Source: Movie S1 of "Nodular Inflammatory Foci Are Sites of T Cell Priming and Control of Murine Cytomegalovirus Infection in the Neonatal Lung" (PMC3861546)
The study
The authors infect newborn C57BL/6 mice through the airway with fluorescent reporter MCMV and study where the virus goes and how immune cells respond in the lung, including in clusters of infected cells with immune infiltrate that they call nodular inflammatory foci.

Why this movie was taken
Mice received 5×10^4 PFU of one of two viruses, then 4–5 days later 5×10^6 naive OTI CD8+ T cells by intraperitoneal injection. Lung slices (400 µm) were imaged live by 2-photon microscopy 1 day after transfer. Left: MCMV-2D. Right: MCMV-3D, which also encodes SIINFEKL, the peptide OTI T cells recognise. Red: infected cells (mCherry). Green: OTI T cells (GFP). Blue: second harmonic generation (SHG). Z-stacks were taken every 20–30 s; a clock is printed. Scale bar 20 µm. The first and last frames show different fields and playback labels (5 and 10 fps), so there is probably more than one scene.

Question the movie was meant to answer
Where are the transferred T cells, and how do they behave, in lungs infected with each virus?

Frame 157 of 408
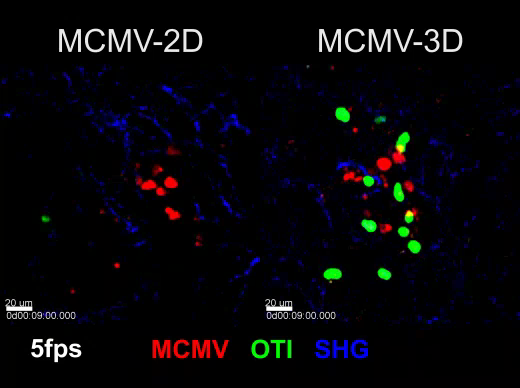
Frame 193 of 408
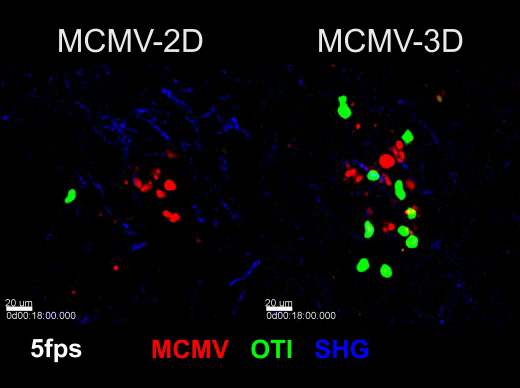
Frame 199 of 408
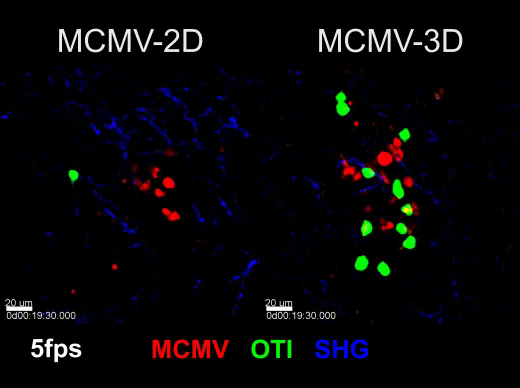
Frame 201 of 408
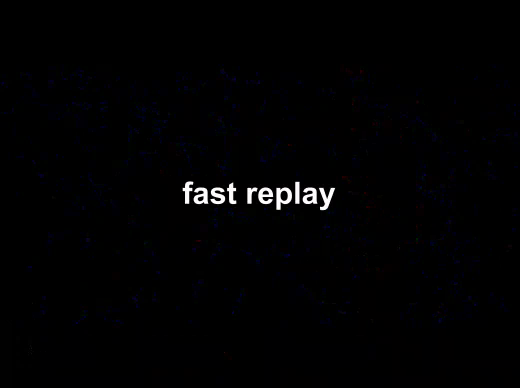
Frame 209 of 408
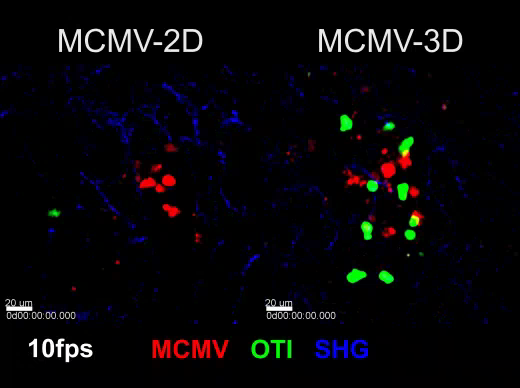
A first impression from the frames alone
Infected partner resolves into several small lobes as its OTI cell detaches. Seen: through about 10 minutes this mCherry cell looks like one mass under the overlapping OTI cell. By 14 minutes it looks like a small round body plus two or three lobes, and it stays lobed to 19.5 minutes. The larger infected cell next to it keeps its outline, so general blurring or loss of focus is less likely. Inference: the notes say large infected cells stay intact, but this smaller one could be a candidate for blebbing or fragmentation after contact. The plainer reading is that the OTI cell had covered lobes already there. If it is a hit, it would matter because T cells this recently transferred are expected to kill poorly.

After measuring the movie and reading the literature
Infected-cell lump separates into lobes beside T cell
In one live lung slice, one lump of virus-infected material that already looked two-part drew apart and showed several lobes over about ten minutes; this began before the overlapping T-cell signal disappeared, and nothing in the movie shows that the T cell caused it.

What decides between separation and death, the original z-stack, unclipped signal and a death marker, is not available. The cause is therefore untested, and this is one event in one movie.

In newborn lungs infected with cytomegalovirus, immune cells gather around infected cells. The first reader saw a red infected mass look single under a green OTI T cell, then lobed as the T cell let go.

The change is real. Saddle depth between red maxima is 5-23 grey levels until 9.5 min, 36 at 10 min and 68-127 from 14 min, against 6 or less in the round neighbour. The two parts drift from about 6.3 to 9 µm apart. It is the only strong splitter of 35 objects scored compact at the start. Brightening late frames to the early total does not hide the lobes.

The story needs correction. An upper body and lower mass with a neck are visible in red by 4-8 min, and most of the lower mass was never under the T cell. Lobing begins at 10 min; green leaves at 12.5-14 min. The lower green part fades in place without enlarging the rest, so it may have left the imaged depth or been a second cell.

I infer that this cluster held at least two bodies that moved apart and fell out of saturation (about 55%). An MCMV-2D cell with no green contact also becomes more lobed, median saddle about 20 to 62, but it fluctuated from the start and dimmed far more. Against my reading, the target is an outlier, the upper body shrinks somewhat, and evidence for a focal shift is mixed. Fragmentation without T-cell killing remains possible (about 25%), as does a mainly display effect (about 15%).

Killing by this T cell is unlikely (about 5%). Of seven objects often overlapped by green, one split strongly. The paper reports no robust lung effect of transferred OTI cells on this virus even 6 or 10 days after transfer, and NIFs with infected cells persist. It also finds OTI cells mostly touching antigen-presenting cells.

No passage read in the paper describes this event. Its fixed sections show and count mCherry remnants in NIFs, and Fig. S3 shows adjoining infected cells. Disruption of infected cells by CTLs is known from lymph-node imaging, summarised in PMC7793284. No other opened movie showed the event; only S3 was measured, and frames 209-248 are a replay.

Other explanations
1. Fragmentation of one dying infected cell, whatever the cause other than the OTI cell. About 25%.
For: real separation, hollowing, outlier of 35; remnants reported in NIFs. Against: two-part shape before the event; no death marker.

2. Killing by this OTI cell. About 5%.
For: lobing begins during overlap. Against: of 7 scored objects with green in at least 30% of time points, 1 split strongly (the target), 1 modestly by metric only, 5 did not (one of these was lost by tracking). An untouched 2D cell also lobes. The paper found no robust effect of transferred OTI cells on MCMV-3D in neonatal lung even 6 or 10 days after transfer, unlike the immune-evasion-deficient virus. Direct OTI-infected cell contact was only occasional. Contact in z is unproven.

3. Mainly display, clipping or focus change. About 15%.
For: saturation loss, dimming elsewhere, 2D cell. Against: gain and blur test, smooth neighbour.

4. OTI cell covering ready-made lobes: rejected as worded, because the red channel is readable under green and most of the lower mass was not covered.

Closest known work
Nearest opened: PMC7793284 (Rastogi 2020, passages). It summarises 2-photon data of Halle et al., in which CTLs contacted MCMV- or MVA-infected cells in lymph node and morphological disruption was the death readout, usually after several contacts. Same readout; differs in tissue, CTL stage and a virus without MHC-I evasion. The original Halle paper was not opened.
PMC3861546 (source, passages opened): mCherry remnants in NIFs, attributed to immune destruction, fixed tissue only.
PMC6112668 (passages): lung NIFs, intact cells versus remnants by shape in fixed sections.
PMC13128127 (passages): early-life lung MCMV and deficient cytotoxic CD8 cells; no single-cell break-up in the passages returned.
PMC9229300: search hit only, not opened.
What is left as new: one unexplained live separation in neonatal lung. That is a description, not a mechanism.

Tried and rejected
- Unmasking by green: rejected from the red channel.
- Release as trigger: rejected, lobing comes 2-3 min earlier.
- Replay as a repeat: same images.
- Dimming alone: rejected by gain and blur test.
- Contact rule: 1 of 7 green-associated objects split strongly.
- Saddle values for '2D left' in a check had neighbour contamination; redone in isolation, noisier and rising from about 20 to 62.
- '2D round' values and the neighbour's late maximum of 73 in a check are contaminated by adjacent cells.
- h-maxima lobe counts too noisy.
- A check tracking of the target merged with its neighbour; not used.
- Checks were cropped on lower cells; not used for the target.

